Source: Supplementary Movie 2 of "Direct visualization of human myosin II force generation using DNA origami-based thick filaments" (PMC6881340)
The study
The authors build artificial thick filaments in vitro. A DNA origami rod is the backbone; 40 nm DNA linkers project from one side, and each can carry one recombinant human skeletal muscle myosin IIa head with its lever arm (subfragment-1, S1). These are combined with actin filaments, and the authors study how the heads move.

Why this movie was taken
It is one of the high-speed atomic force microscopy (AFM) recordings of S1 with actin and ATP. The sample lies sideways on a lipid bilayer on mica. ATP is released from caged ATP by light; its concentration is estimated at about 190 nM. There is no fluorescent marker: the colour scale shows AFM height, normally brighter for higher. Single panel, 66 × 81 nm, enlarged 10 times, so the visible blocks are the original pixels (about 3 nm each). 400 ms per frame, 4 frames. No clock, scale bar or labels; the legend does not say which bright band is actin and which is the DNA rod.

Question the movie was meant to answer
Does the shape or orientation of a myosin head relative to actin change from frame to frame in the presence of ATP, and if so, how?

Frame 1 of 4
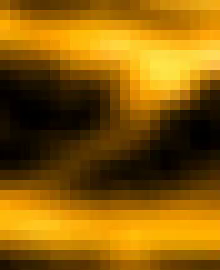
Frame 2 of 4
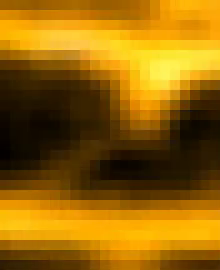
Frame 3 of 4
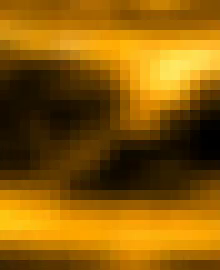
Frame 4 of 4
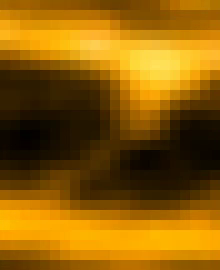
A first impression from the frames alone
The head pivots about its tethered end, with the larger shifts at the actin side. The frames show the rod-facing end of the mass moving by no more than about one original pixel along the filaments. The tallest, actin-side part shifts by up to about 5-6 nm, and most of the change in lean comes from it. A textbook lever-arm swing, seen with actin held still, has the motor fixed on actin and the far lever tip moving. Here the hinge appears to be at the wrong end. My inference is that the tether or bilayer holds the lever tip while the motor rolls or shifts on actin, or actin moves under it. Otherwise the filament assignment is wrong, or the height peak is not the motor centre. This bears directly on whether the tilt can be called a lever swing or its reversal.

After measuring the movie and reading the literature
Myosin head lean changes; hinge cannot be placed
In four AFM images of one muscle myosin head the lean changes back and forth, but which end is the hinge cannot be decided from these pixels, and the paper itself already measures and draws the head shifting over a fixed lever tip.

The test this claim most needs, aligning the frames along the filaments, could not be met: near-equal fits span about 3-7 nm, as much as the motion claimed. The evidence is one head over three transitions.

A myosin head binds actin with its motor and swings a lever. If actin is held still, the motor should stay and the lever tip move. The first reader saw the reverse, a hinge at the tethered end.

The lean change is there: row centroids lean about 26, 16, 23 and 15 degrees, matching the paper's pre, post, pre, post labels. The rod-facing tip of the bright mass stays within 1.5 nm by contour, as the reader said.

The 5-6 nm actin-side shift appears in one of three transitions and only for the brightest point. That point also differs by 5.6 nm between two frames of similar lean. By centre of mass, the paper's method, the shifts are about 0.5-2.6 nm unless only the brightest pixels are kept.

Is the actin side the larger mover? By uncorrected centroids, barely in two of three transitions (by 0.2-0.3 nm), while the first clearly opposes it (0.5 against 2.3 nm). With the strand trimmed, the last transition does favour the claim, 1.0 against 0.0 nm. On average the two ends move in opposite directions. A synthetic drift-free head separated the two hinges cleanly; the real one matches neither. Subtracting a bump on the rod would make the motor the fixed end in frames 1-3, but rod registration disagrees and favours the reader in frames 3-4, so I rely on neither.

The other movie does not clearly repeat it: its first step moves mainly the lower rows and its second most of the head, though its brightest point moves more at the top in that second step.

The core idea is in the paper. Fig. 2e measures displacement at the motor and Fig. 2f fans motors about a fixed lever tip; Fig. 7b instead draws the motor fixed and the lever swinging. With actin free to slide and the tip tethered, both can describe one swing in different reference frames (inference). Rotation about the lever-arm/S-2 junction was also proposed from electron microscopy (PMC4620508).

Seen: a changing lean. Untested: which end is fixed, and any role of tether, bilayer or ATP. What remains is a caution: these AFM frames alone do not locate the hinge, and I found no separate measurement of the two ends in the paper.

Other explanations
1. Pivot about the tethered lever tip, motor and actin moving over it (about 20%). For: fixed tip contour; f3 to f4 trimmed centroids, 1.0 vs 0.0 nm; the paper's Fig. 2f draws this fan and couples orientation change to actin translocation. Against: f1 to f2 here and f1 to f2 in Movie 1 move the lower rows more; mean actin sliding of 1.4 nm/s is 0.56 nm per frame (inference). Actin shift itself is unreadable (band correlation 0.86-0.95).
2. Textbook swing with motor fixed (about 12%). For: rod-bump correction of f1-f3; f1 to f2 in both movies; the paper's Fig. 7b draws this. Against: correction is unreliable, lower rows merge with the strand, tip contour does not move.
3. Filaments assigned the wrong way round (about 3%). Against: cartoons put motor at top, linker at bottom.

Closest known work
PMC6881340 (opened; source): nearest. Same head displacement, drawn over a fixed lever tip (Fig. 2f); does not test the hinge. PMC4620508 (opened): electron microscopy of myosin heads with actin; distal catalytic domain moves 3.3 nm, proximal 2.5 nm, explained by rotation about the lever-arm/S-2 junction (its Fig. 7B): the same hinge idea, in native filaments, nearly isometric, with antibody marks. PMC4256461 (opened): myosin V leading-head rotation by high-speed AFM read as the lever-arm swing. PMC9100425 (opened): myosin V AFM images lack structural detail and sequential scanning can distort moving molecules. PMC12158783 (abstract only): lever swing by time-resolved cryo-EM. Left as new: nothing established; only an untested question of which end moves in this assay.

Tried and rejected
Global brightest pixel (jumps between similar-lean frames); row half-maximum edges (fail where motor meets actin); registration by bands and by head-free, rod-only and gap-plus-rod masks, all poorly constrained along the filaments; rod-bump correction (bump flattens in f4, recipes give -1.9 to +2.9 nm; first script stopped with an error; final table uses f1-f3). My first reading, that the rod bump makes the motor fixed, is withdrawn because the other registrations disagree.

